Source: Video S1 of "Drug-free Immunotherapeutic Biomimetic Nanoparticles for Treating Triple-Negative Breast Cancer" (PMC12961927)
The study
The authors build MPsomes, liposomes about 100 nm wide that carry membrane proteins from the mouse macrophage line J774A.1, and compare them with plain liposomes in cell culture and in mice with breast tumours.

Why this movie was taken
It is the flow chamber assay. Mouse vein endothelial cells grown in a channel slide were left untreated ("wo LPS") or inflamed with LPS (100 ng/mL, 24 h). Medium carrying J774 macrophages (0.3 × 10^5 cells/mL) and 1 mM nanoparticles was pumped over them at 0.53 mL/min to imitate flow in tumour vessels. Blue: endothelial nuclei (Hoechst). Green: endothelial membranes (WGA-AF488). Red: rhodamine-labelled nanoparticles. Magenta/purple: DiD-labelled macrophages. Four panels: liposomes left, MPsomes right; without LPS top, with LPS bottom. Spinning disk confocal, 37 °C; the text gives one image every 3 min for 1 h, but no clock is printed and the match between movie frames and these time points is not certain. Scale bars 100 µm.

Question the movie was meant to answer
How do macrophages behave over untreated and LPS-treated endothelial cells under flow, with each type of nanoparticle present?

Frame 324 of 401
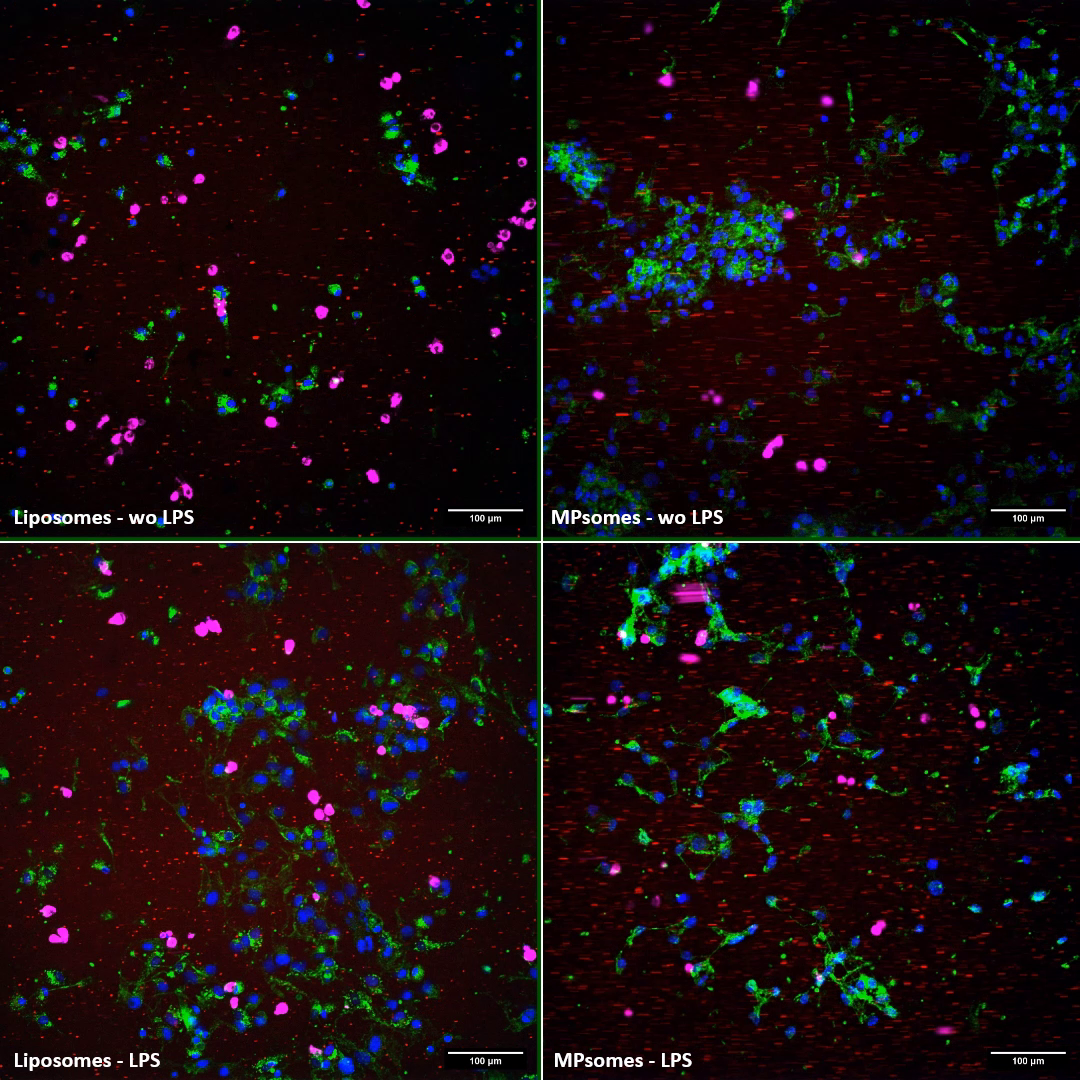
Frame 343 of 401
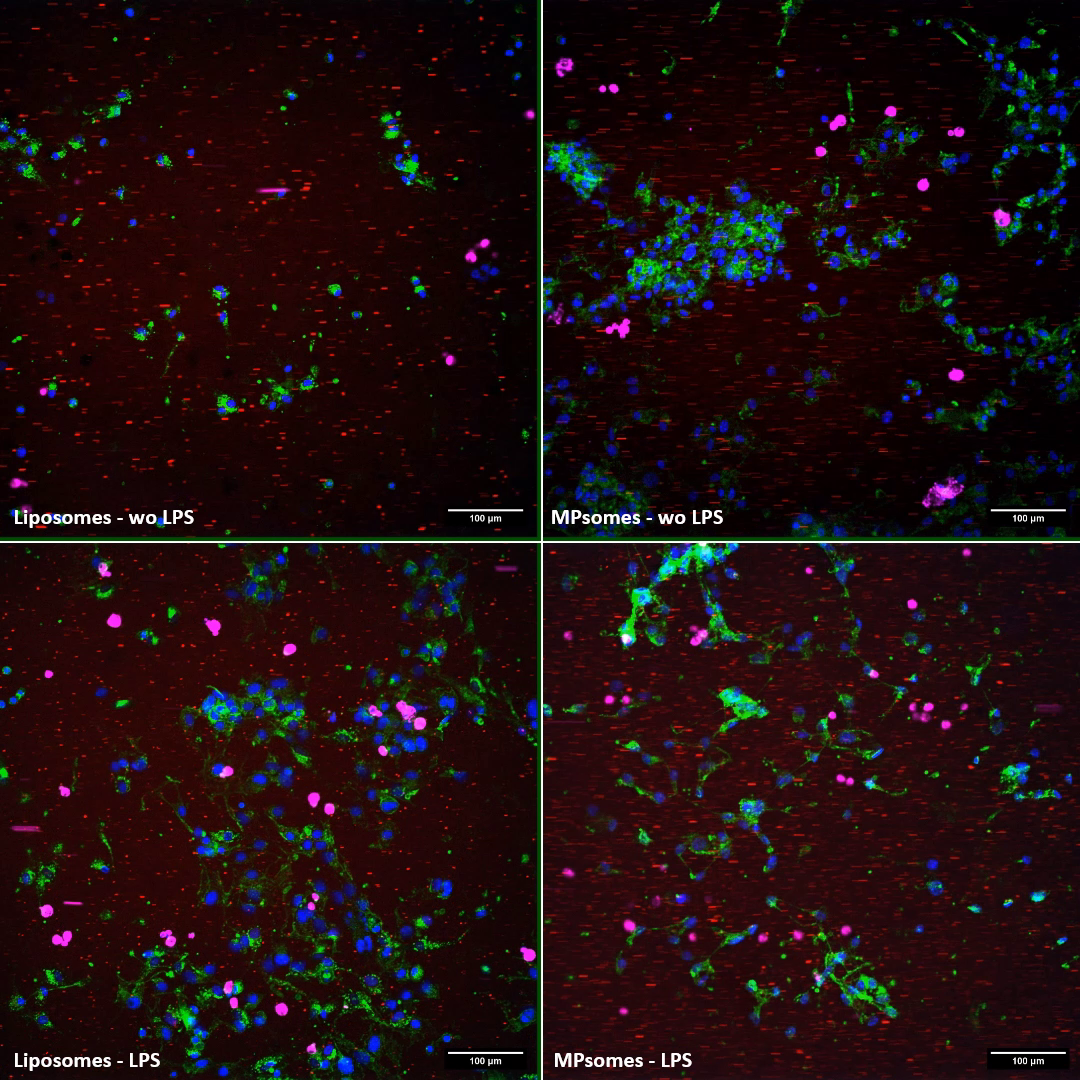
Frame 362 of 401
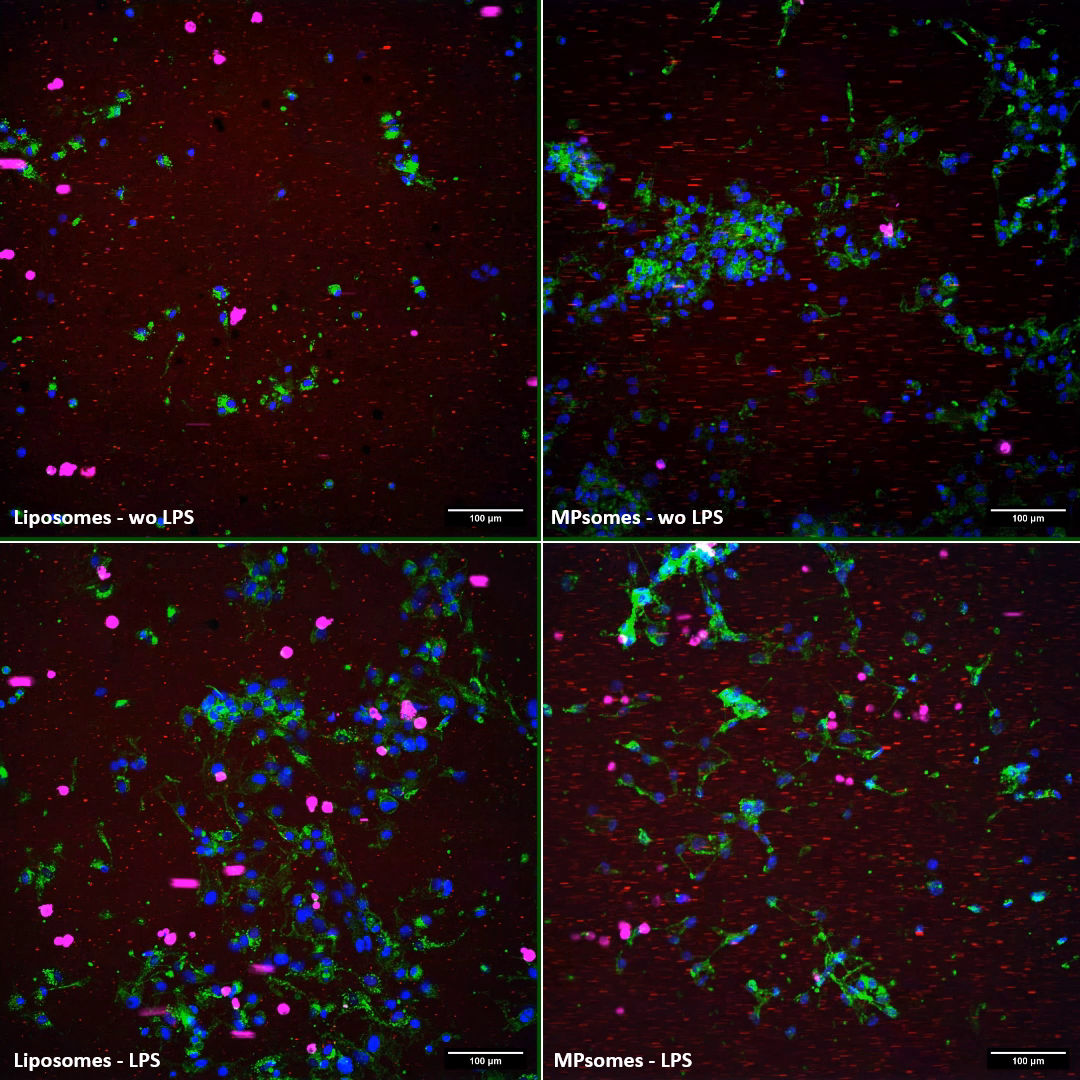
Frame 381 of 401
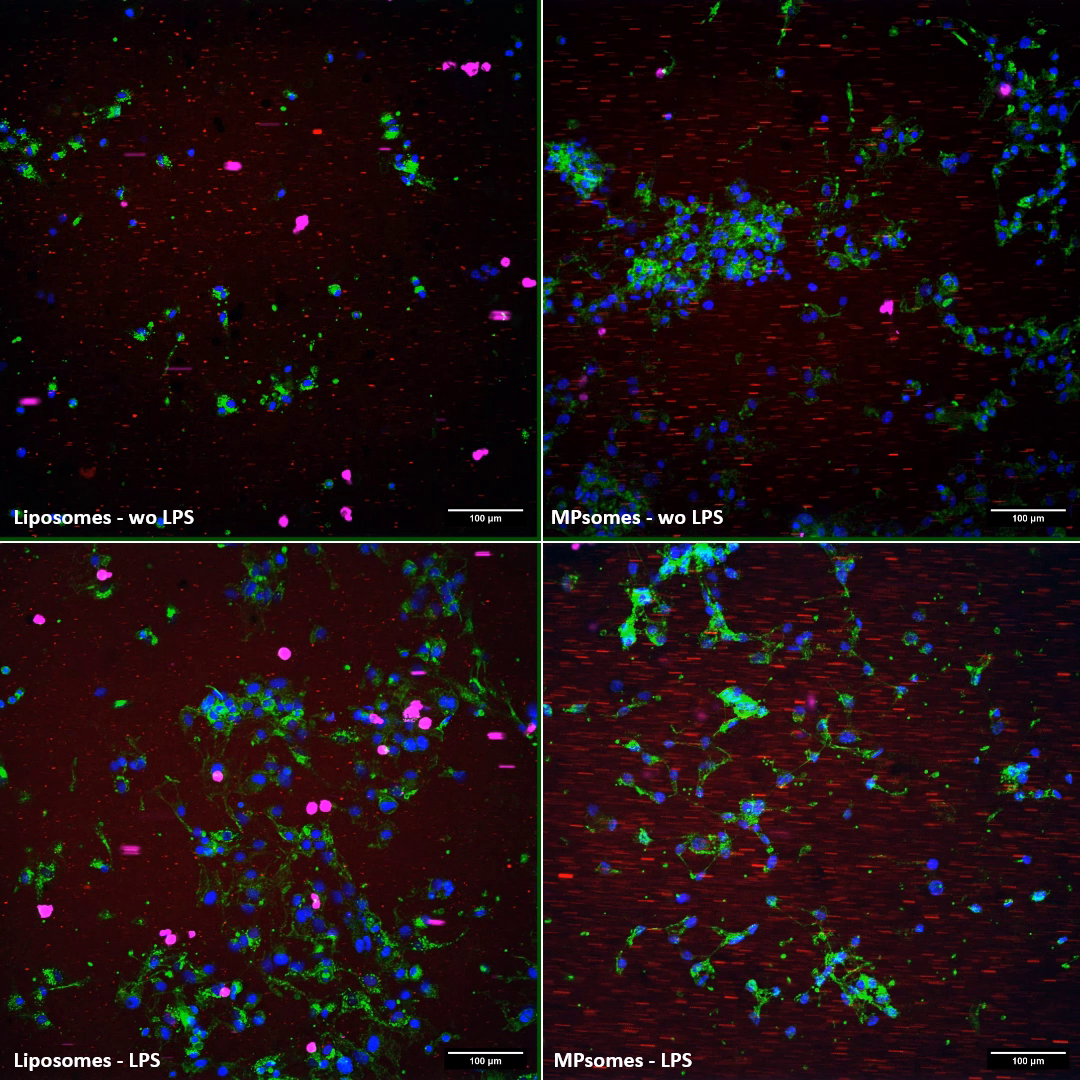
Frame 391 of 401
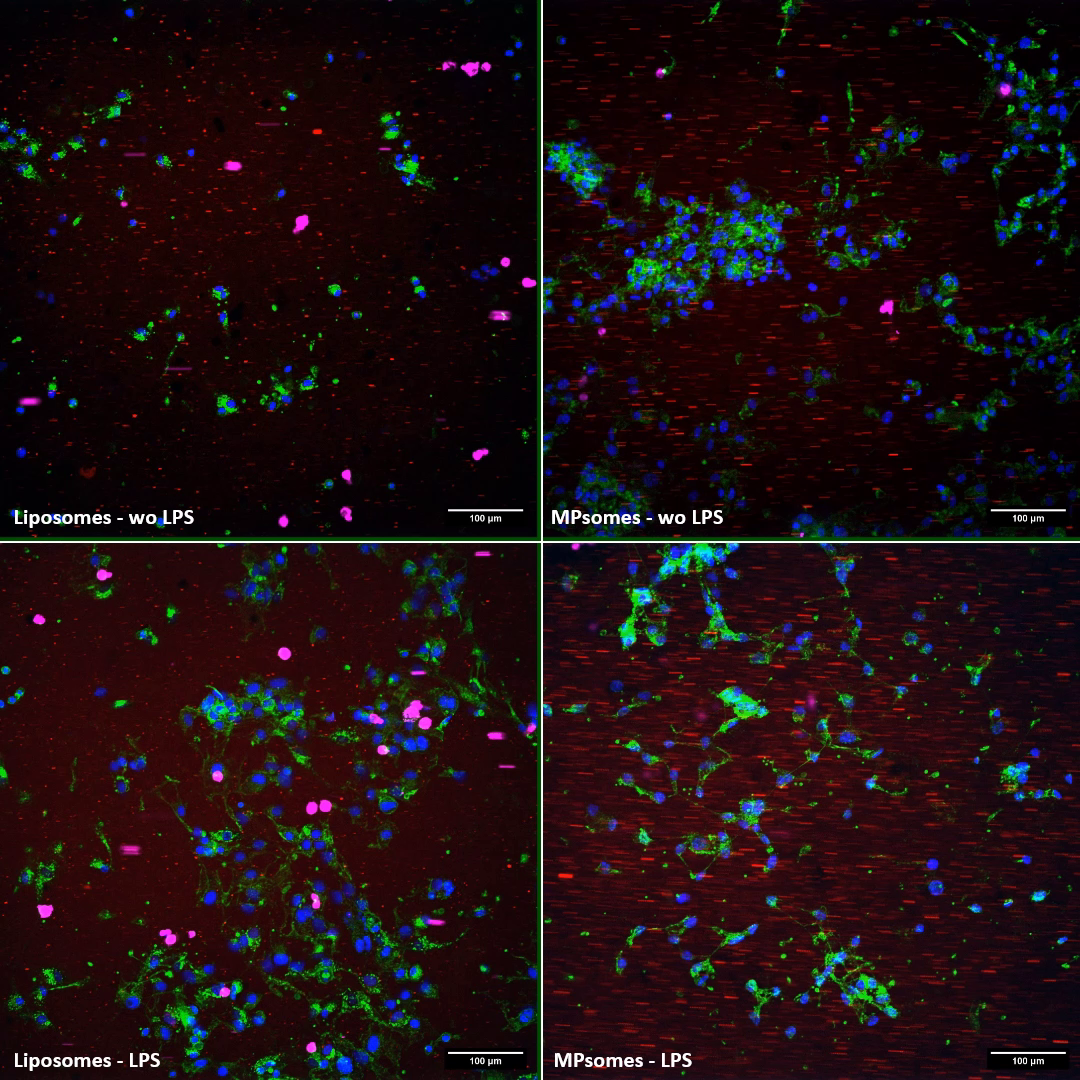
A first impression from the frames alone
The macrophage layer runs backward in time over the last four images. Seen: the macrophages at frames 324, 343, 362 and 381 sit at the sites, and with the outlines, of frames 58, 39, 20 and 1. The order is exactly reversed, one 19-frame step at a time. At 381 even streaked passing cells match frame 1, and flow cannot return those to place. Inference: exposures were played in reverse or misordered, so the rise from ten to 23 macrophages at 324 is not late capture. Any count of late adhesion on inflamed endothelium with liposomes taken from this panel would be inflated.

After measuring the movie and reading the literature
Movie's first four images reuse late-position macrophages
In the liposome-plus-LPS panel, four time points appear twice in the macrophage colour, in opposite order, because the first four images seem to combine macrophage and particle pictures from about the same moments as the last four with vessel-cell pictures from another time; this points to an assembly error and not to cell behaviour.

Raw timestamps are not available, so the cause of the fault and the true direction of time are untested.

In this assay macrophages flow over inflamed endothelium and some stick. The first reader saw that, with liposomes and LPS, the macrophages of the last four images repeat those of the first four in reverse. That is correct in 4 of 4 pairs. The movie is 21 held images. T1/T21, T2/T20, T3/T19 and T4/T18 correlate at 0.82-0.96 in the macrophage colour, and 13 of 14, 18 of 20, 18 of 19 and 19 of 19 macrophages are re-found within 2 px. Streaked passing cells coincide only in T1/T21; in T2/T20 they are displaced along the flow, so that pair is two exposures, probably close in time.

The explanation needs turning round. Nuclei and membranes do not mirror. They form one smooth series 21, 20, 19, 18, (1-5), 6...17, with steady drift except that T1-T5 do not move. Cells block the red particle haze and leave shadows. Twelve nuclei are present in T19-T21 and absent from T1-T5. Their shadows appear at 9, 11, 10 and 11 of 12 sites in T1-T4, at 11-12 in T18-T21, and at 0-1 in each of T5-T17. So the red and macrophage layers of T1-T4 appear to belong with T18-T21, laid over vessel cells from about T5. Weak points: only 2 nuclei serve the converse test (shadowed at 0, 0, 1 and 1), T3 is noisy, and red picks the mirror partner in 3 of 4.

T18-T21 are self-consistent and adjoin T5. Whether they are late is inferred. The post-wash Fig 5D carries the T1/T21 macrophages (score 0.99, against 0.24 at T17), which favours T21 as the end, but its nuclei fit the macrophage offset at T17 and not T21, and two clustered macrophages are unmatched. I give about 60%. The claim that the rise at frame 324 (9 to 19 objects) is not late capture is therefore unsupported.

The published counts are described as made after washing, so inflation of Fig 5B,C is not shown. An adhesion time course read from this panel would be unsafe. The other three panels show different repeats, cause untested.

The passages read, the supplement text, Fig 5 and Fig S4-S5 do not mention this, nor did three searches. It is a movie-assembly artefact.

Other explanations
(a) Last four images reversed, as first written (about 8-10%): explains the DiD mirror; against it, T1-T4 are the ones whose red disagrees with their own nuclei (9-11 of 12 sites), and T18-T21 agree across red and blue.
(b) Same hybrids but real order T21 to T17, with macrophages lost over time (about 40% given the hybrid account): favoured by the Fig 5D nuclear offset, disfavoured by its macrophages.
(c) True return of macrophages (under 1%): 13-19 cells per pair back within 2 px, and coincident streaks in T1/T21.
(d) Neighbouring z-slice or repeat exposure of the T18-T21 time points used in T1-T4: compatible with displaced T2/T20 streaks and different particle patterns; a mechanism for the best explanation, untested.
(e) Compression or held frames: rejected; the large steps fall at image changes, and red differs between pair members.

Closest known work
Nearest: PMC12961927 (source, opened): same data; does not report the repeat. PMC12921465 (opened, passages): leukocyte-protein nanoparticles on inflamed endothelium under flow; similar assay, nothing on frame order. PMC9714205 (opened, passages): macrophage-membrane liposomes competing with macrophages in plaques; similar idea, no flow assay in the passages read. PMC11355451 (search abstract only): time-lapse alignment against stage drift, not repeated exposures. Left as new: only the description of an ordering fault in this movie; no biology.

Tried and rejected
Fine red correlation as a same-exposure test: 0.00-0.02 for the four pairs, so the particle exposures are not identical (control). Direction from macrophage versus nuclear drift: cell movement of 1-5 px swamps 1-2 px drift, no verdict. First registration with a fixed mask was biased to zero, replaced by masked correlation. Pixel-mean shadow test replaced by a per-nucleus count. Spectral order of the other panels is noisy and not relied on, except for MPsomes+LPS T12, which pairwise correlations support. Fig 5D positions were read by eye (about 2 px).

